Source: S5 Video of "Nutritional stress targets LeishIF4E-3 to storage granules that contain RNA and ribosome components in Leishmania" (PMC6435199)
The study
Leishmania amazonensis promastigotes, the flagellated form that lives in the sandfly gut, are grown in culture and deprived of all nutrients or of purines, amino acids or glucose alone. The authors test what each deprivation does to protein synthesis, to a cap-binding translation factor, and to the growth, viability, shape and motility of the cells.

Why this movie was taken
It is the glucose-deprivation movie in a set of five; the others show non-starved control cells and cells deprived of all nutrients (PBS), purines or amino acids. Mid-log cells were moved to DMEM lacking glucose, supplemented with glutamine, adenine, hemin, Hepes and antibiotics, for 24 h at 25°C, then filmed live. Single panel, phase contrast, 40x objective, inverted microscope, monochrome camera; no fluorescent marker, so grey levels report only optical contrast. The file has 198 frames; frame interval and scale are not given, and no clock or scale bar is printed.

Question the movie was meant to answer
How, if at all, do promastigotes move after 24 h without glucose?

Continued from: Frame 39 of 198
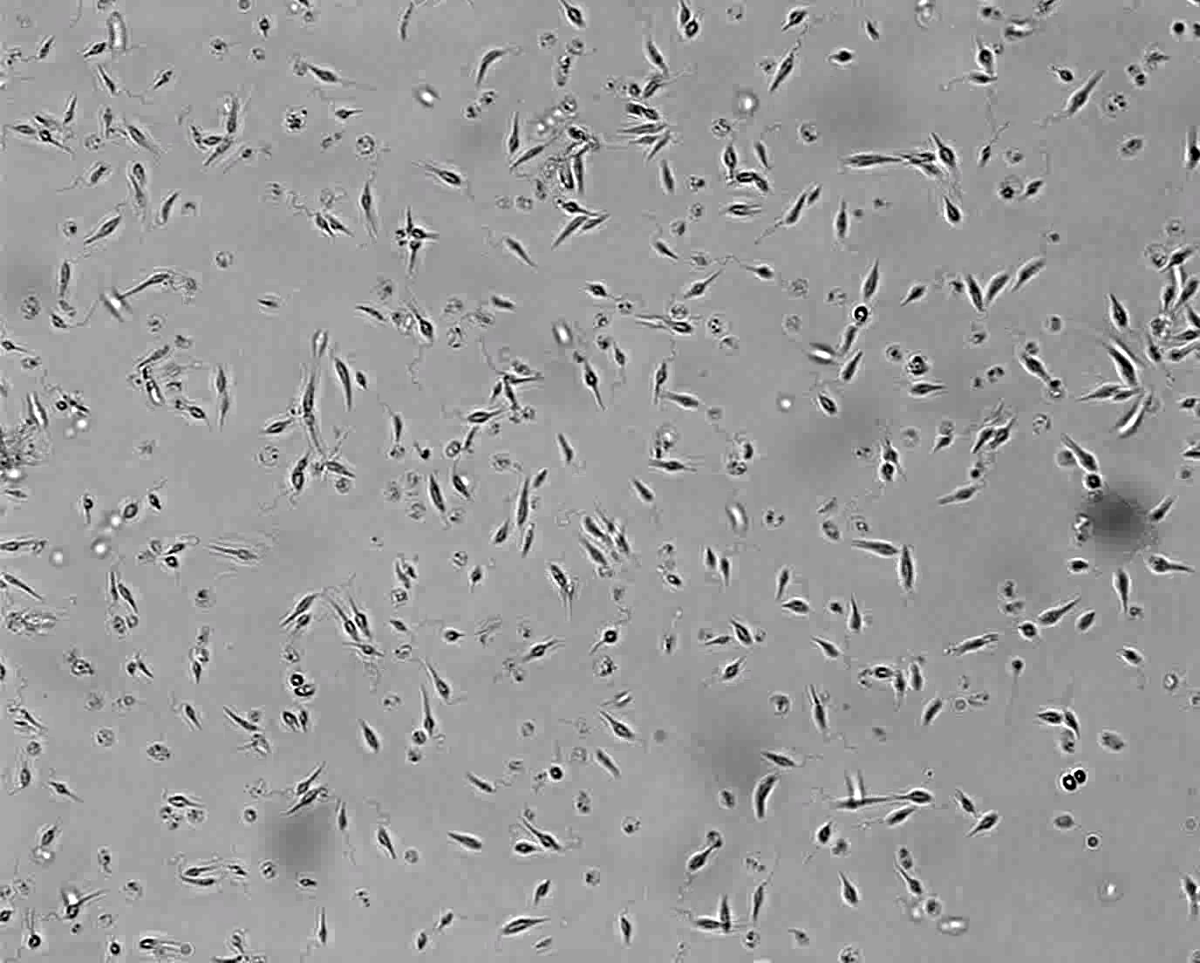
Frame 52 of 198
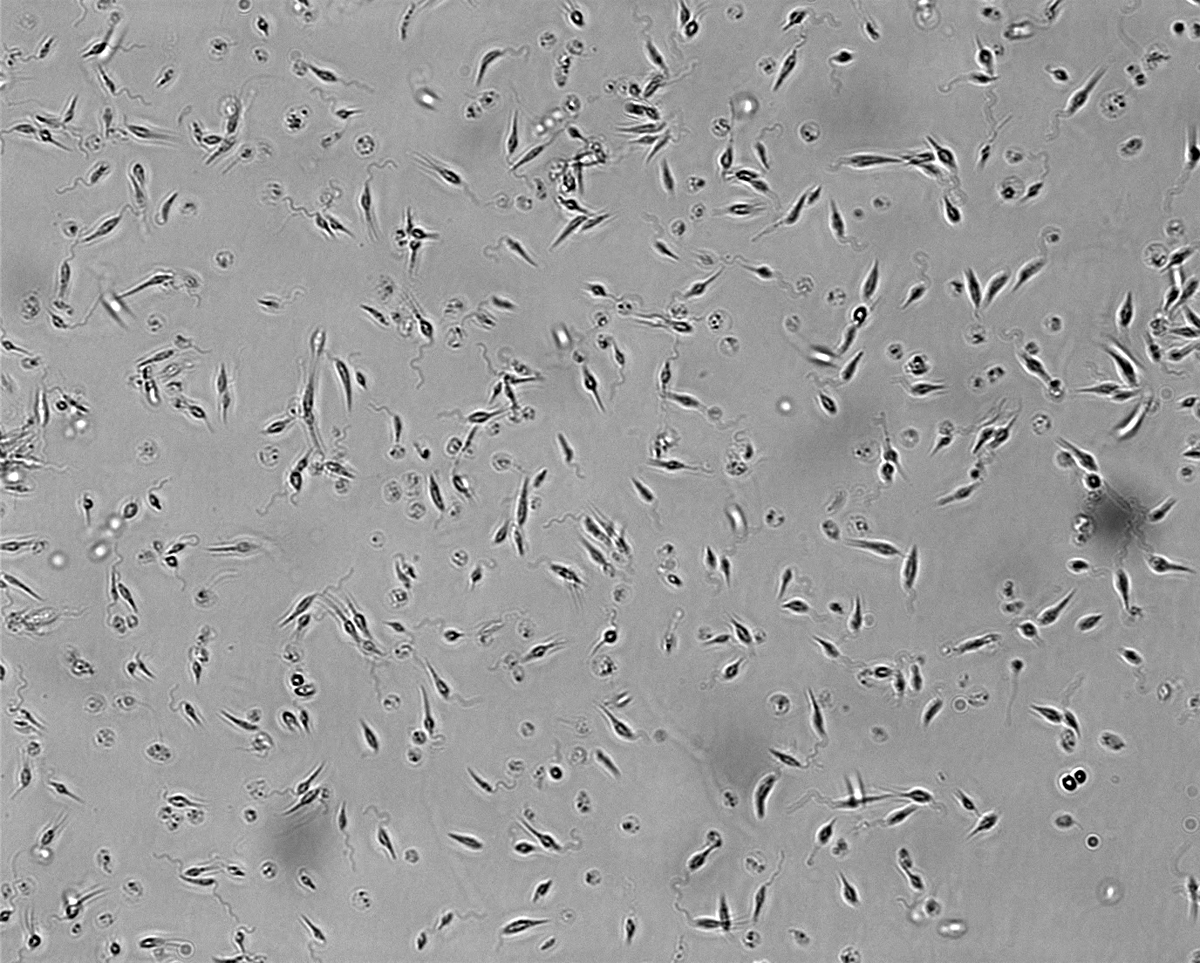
Most starved promastigotes hold their positions while some turn on the spot and many flex their flagella. A spindle just below the chain tips from upright to nearly horizontal, then swings back almost upright without travelling. This is a second pivoting cell, separate from the one above the star-shaped cluster. Its posterior end sweeps, its flagellum trails from the end that moves least, and its neighbours stay put, so flagellar drive against a hold near the front fits better than flow. Near the upper-left edge, the bright, out-of-focus cell leans from upright to diagonal over its still, dark neighbour.

As the image sharpens late in the interval, thin flagella become readable and differ from frame to frame. The spindle beside the star-shaped cluster curls its flagellum from an open wave into a hook, and the cell below the cluster shifts the bends along its own, both with still bodies. These axonemes are working. A thicker, hooked flagellum on a close pair of cells keeps its bend, so activity is uneven. Around the dark blur on the right, several flagella converge in a rosette-like group; such contact could restrain cells.

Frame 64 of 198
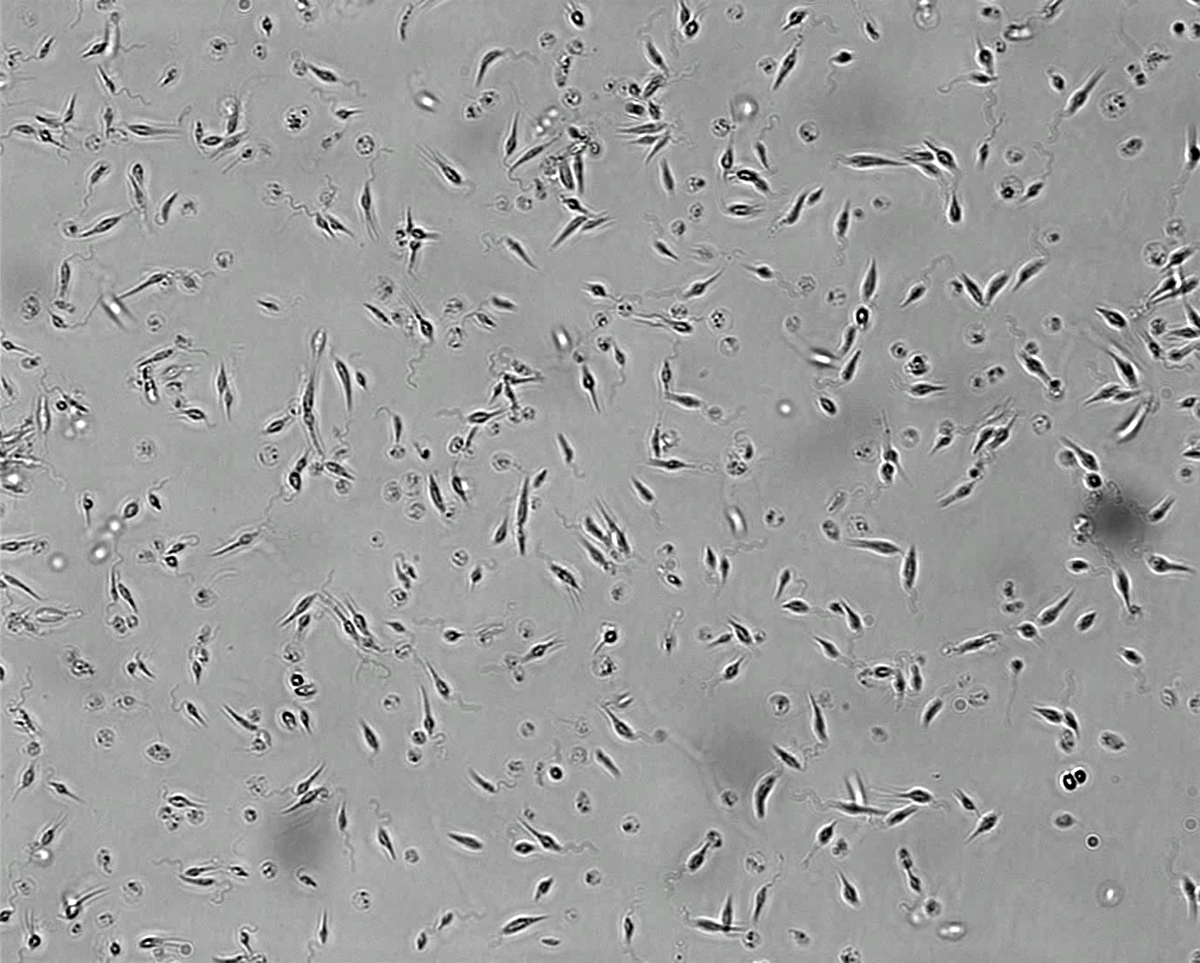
Several starved promastigotes turn about fixed points, flagella flex on many more, and none swims away. Beside the crowded right edge, a nearly upright cell rotates to a shallow diagonal. Its lower end stays almost in place while the other sweeps, so that end is probably attached to the surface or a neighbour. The isolated cell above the star-shaped cluster again swings to horizontal and back, and the chain's end cell flips well away from its partners before returning.

The flagella are clear enough to follow. Beside the star-shaped cluster, a spindle's flagellum passes from a closed loop to a hook, a two-crested wave and a hook again while its body does not move. The cell below the cluster changes its bends at almost every frame, sometimes gradually and sometimes abruptly. At least eight free flagella behave like this. Flow or drift would move body and flagellum together, so this is good evidence for dynein-driven bending, though no regular wave running tip to base can be traced. In the left-edge cluster, the long flagellum slopes steeply downward. Since cells can bend their flagella, loss of ATP alone is a poor explanation for their failure to travel; weak or irregular beating and attachment fit better.

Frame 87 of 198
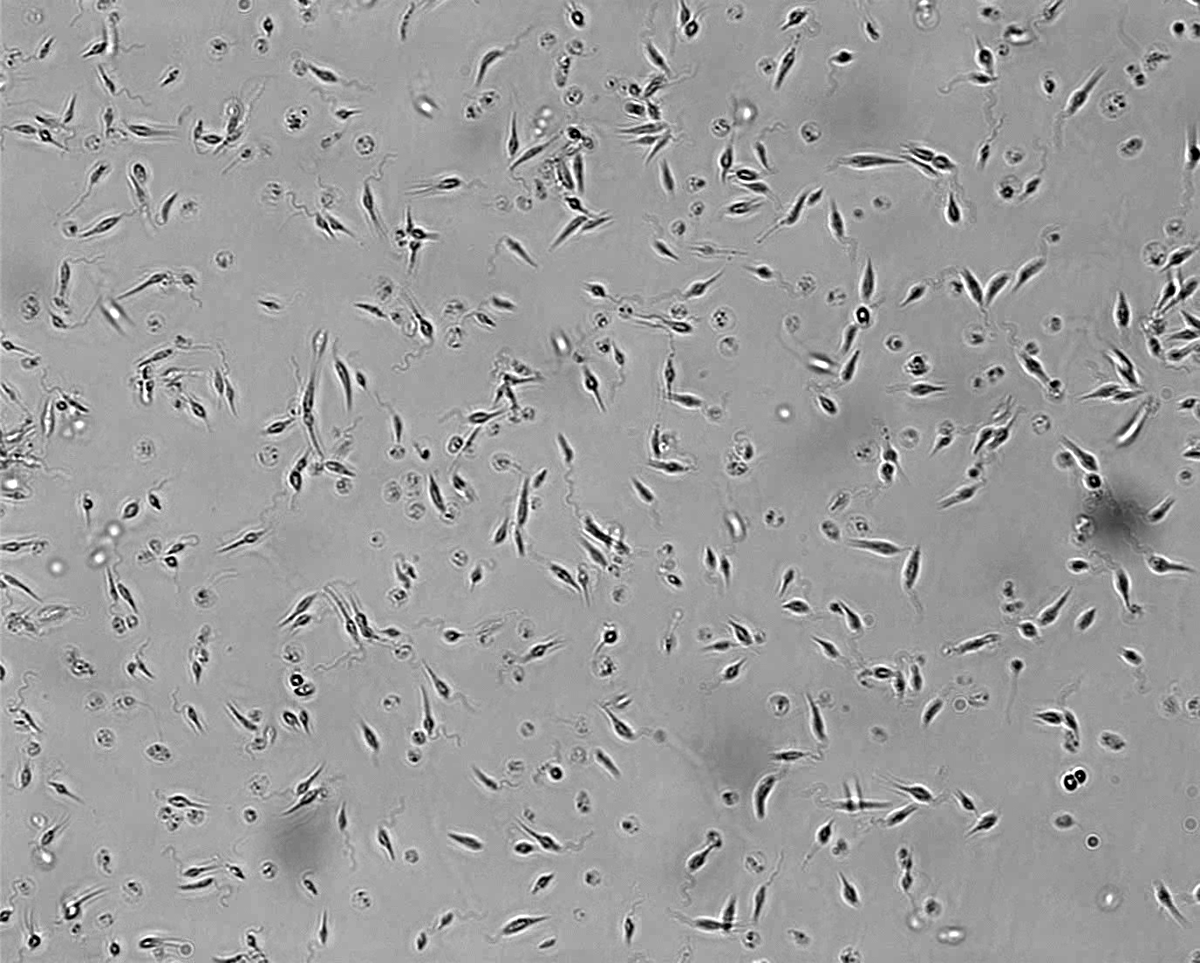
The starved promastigotes keep bending their flagella and swinging about fixed points, and I still see no sustained swimming. At least a dozen free flagella change shape while the bodies bearing them stay still. The one beside the star-shaped cluster closes into a loop and opens again, and several at the edge of a tight bundle of cells sweep over one another. A few, such as the thick hooked one on a close pair of cells, do not change at all.

Beside the crowded right edge, the cell that had turned to a shallow diagonal stands upright again, then rocks through smaller angles. This weakens the earlier reading of a sustained one-way turn: that sweep was part of a reversible swing, which is harder to explain by steady flow. Below the chain, the pivoting spindle leans to a clear diagonal and returns close to upright, with its flagellum trailing below and perhaps catching on the next cell. Late in the interval, the isolated cell above the star-shaped cluster swings through horizontal within a few frames. The chain's end cell rocks again while its partners hold.

Dynein therefore remains active in many cells, but its output turns or waggles them in place.

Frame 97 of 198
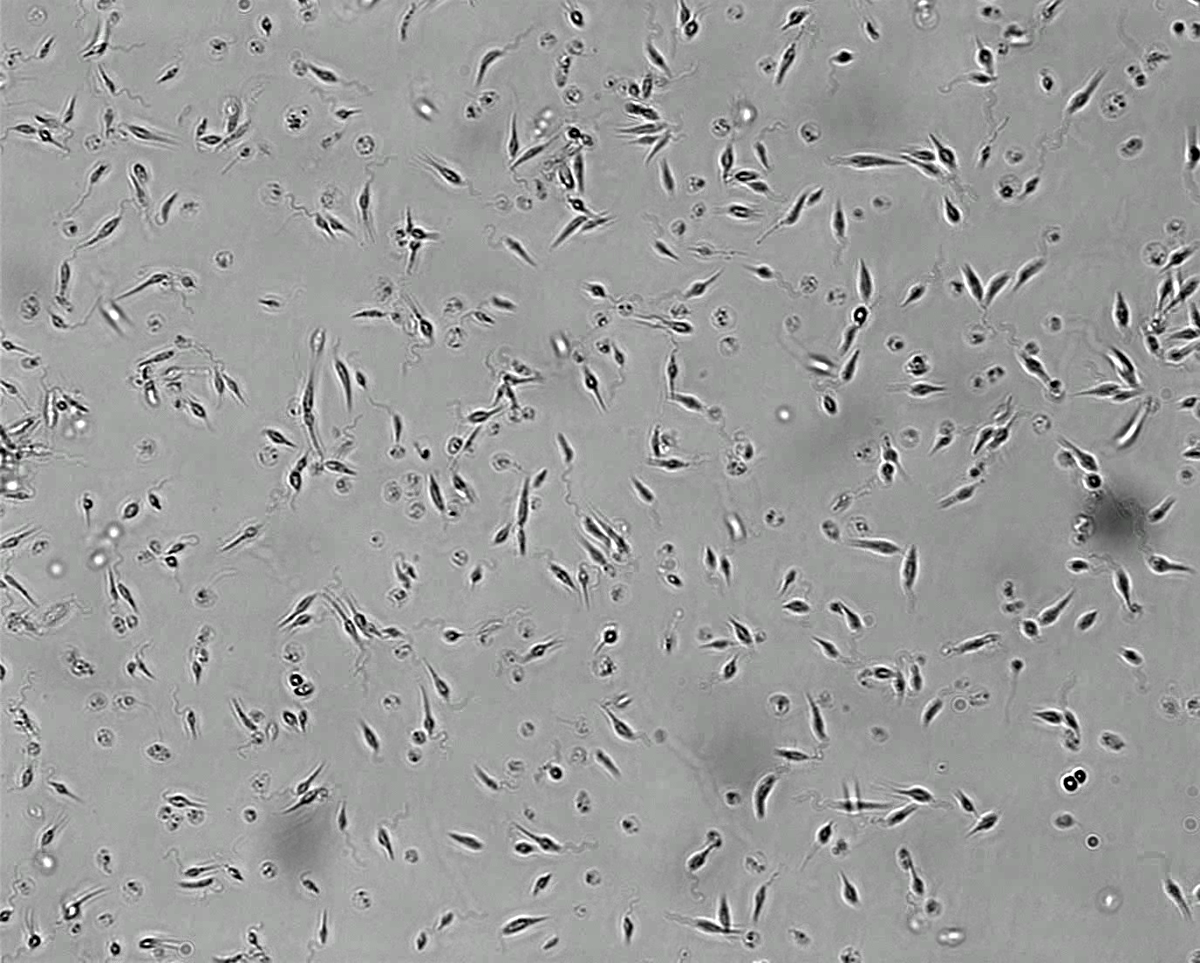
The starved promastigotes still pivot without travelling, and the larger turns come in short bursts separated by rest. The isolated cell above the star-shaped cluster stays nearly horizontal for the first few frames, swings quickly to the opposite slope, then turns only a little further; its flagellum points a different way before and after the swing. A cell beside the long, upright pair of spindles does much the same later, reversing its tilt within a couple of frames. The two turns come at different moments while neighbours hold still, which argues against flow and fits bursts of flagellar bending in held cells.

Between such bursts, the flagella of many still cells keep changing. Next to the V-shaped pair, a flagellum that had lain level toward the pair lifts to near upright in the last frames, with almost no turn of its body. Below the star-shaped cluster, another is drawn up and re-curled. In the left-edge cluster, the long flagellum swings up to nearly horizontal and the cell body bearing it rotates too, so much of that movement is probably the whole cell swinging. Bending is thus widespread, while turning of the body is rarer and travel is absent.

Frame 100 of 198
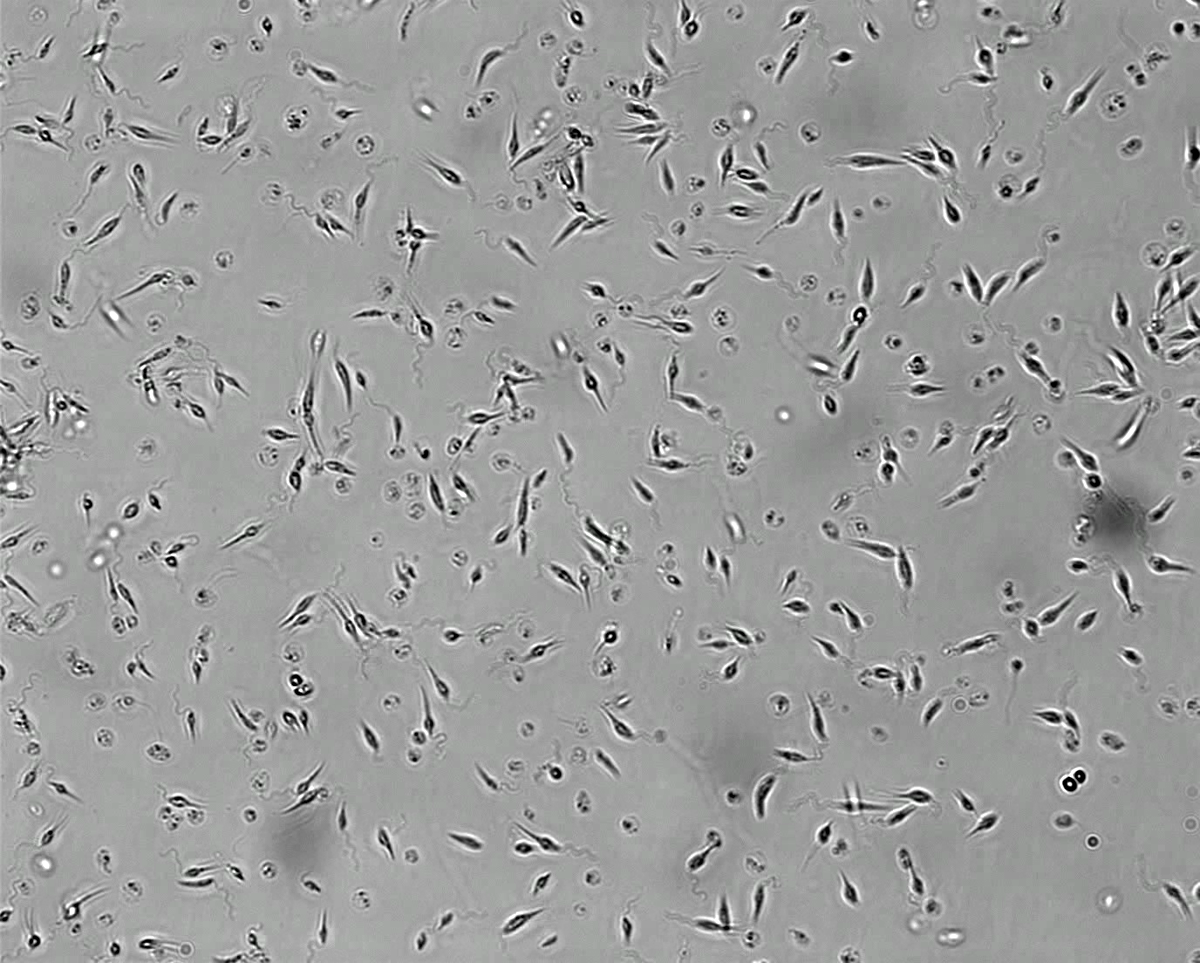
Most starved promastigote bodies stay where they are over these few frames, but several flagella keep flexing. Below the star-shaped cluster, one straightens from a hooked end into a long wave. The flagellum hanging from a group of parallel cells swings outward as it unfolds, and the one beside the star-shaped cluster slowly shifts its crests. These changes are gradual from frame to frame, so the bending looks slow and irregular rather than a regular swimming beat.

In the left-edge cluster, the long flagellum lifts slightly further, which continues the slow swing of that cell. One spindle in a touching pair in the lower right half of the field leans about 20 degrees toward its horizontal partner, as a cell hinged at a contact might under weak flagellar force or thermal motion. The thick hooked flagellum on the close pair of cells again stays fixed. Dynein is evidently working in some axonemes and not visibly in others, and neither pattern carries a cell away.

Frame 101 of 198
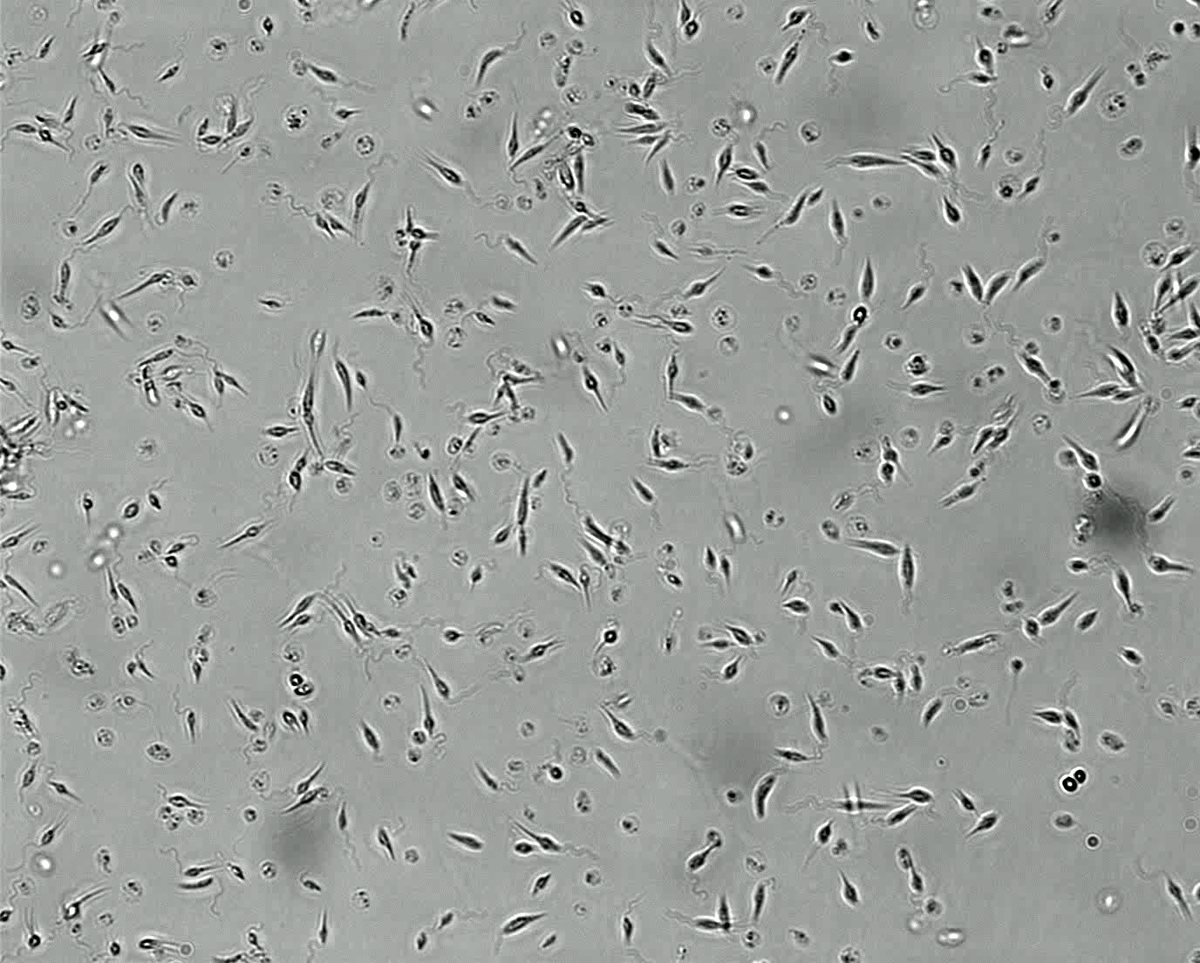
The starved promastigotes remain in place over this single frame step, while small changes in flagellar shape continue. Beside the V-shaped pair, a flagellum bends into a tighter curve over a body that does not turn. The one beside the star-shaped cluster extends, and the one on the group of parallel cells swings back. Even one step therefore shows working axonemes, though it is too short to trace a wave.

In the touching pair in the lower right half of the field, the spindle that had leaned toward its horizontal partner is nearly upright again, while the partner barely shifts. The lean therefore looks like part of a small rocking motion about their contact. Weak flagellar force could drive it, but so could thermal motion of a loosely joined cell. The left-edge cluster's long flagellum has faded where the image was re-encoded, so its slow swing cannot be followed here. Complete loss of ATP is unlikely in the flexing cells; adhesion, damage and feeble beating remain possible reasons for the lack of travel.

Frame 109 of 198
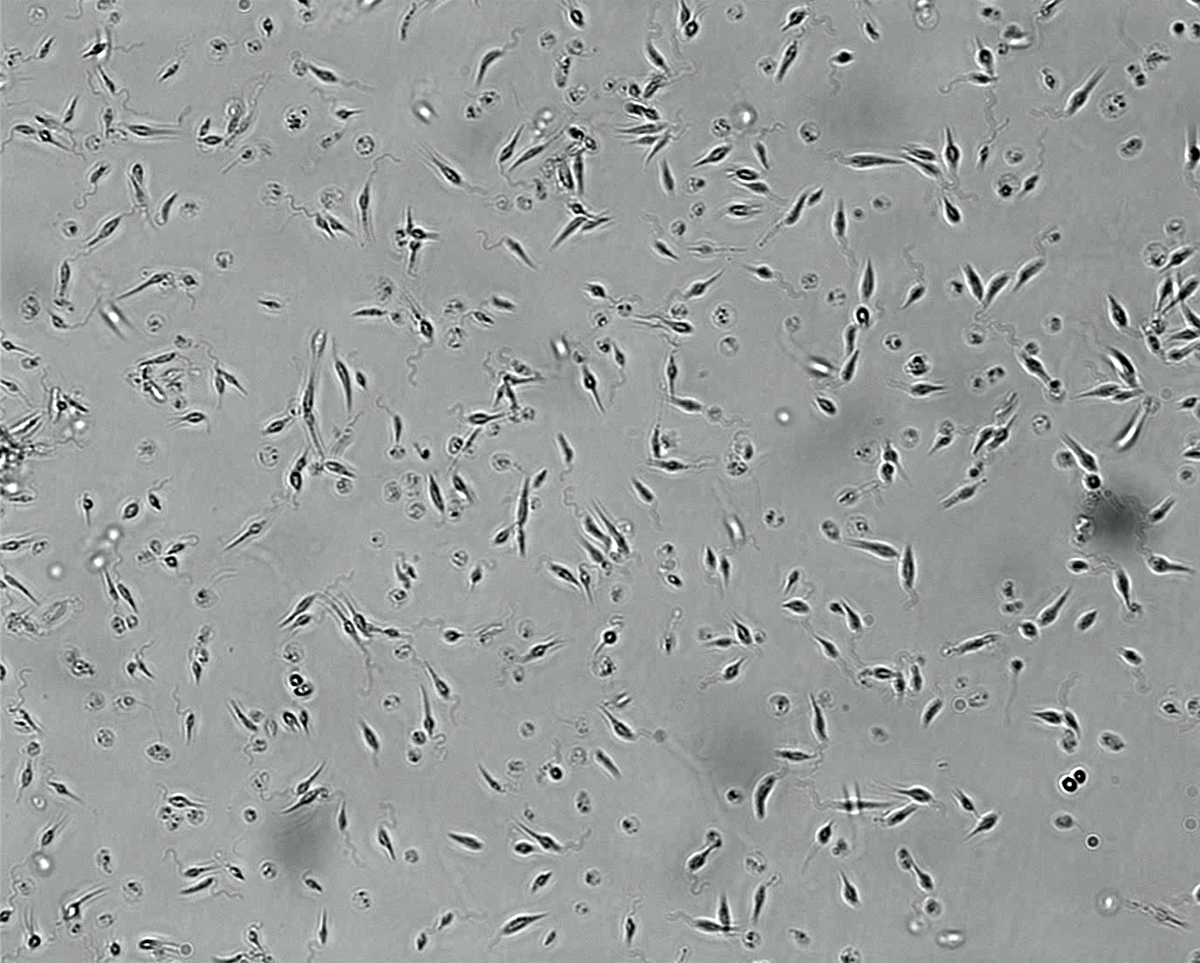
A cell near the lower-right corner gives the clearest view of a working flagellum. Its flagellum takes a new shape at nearly every frame, from hook to open curve to a tight fold, while its body is pushed down from a steep to a shallow diagonal. Its rear end, at a bright neighbour on the edge, moves much less. The last frame smears just as the flagellum unfolds, which is probably quick movement made worse by encoding. The cell is beating against something that holds its posterior, so its dynein still has ATP, yet it does not travel.

Two other cells turn at their own times. In the upper field, left of the chain, a cell leans from nearly upright to diagonal, goes almost horizontal over two frames, then tips partway back. The chain's end cell rises to upright in the first few frames and stays there while its partners hold. Unmatched turns side by side argue against flow. Thinner flagella elsewhere also keep reshaping, including the one beside the star-shaped cluster. In the left-edge cluster, the long flagellum is resolved again with a raised crest and down-turned tip; it was lost to compression before, so this cannot show when it was bent.

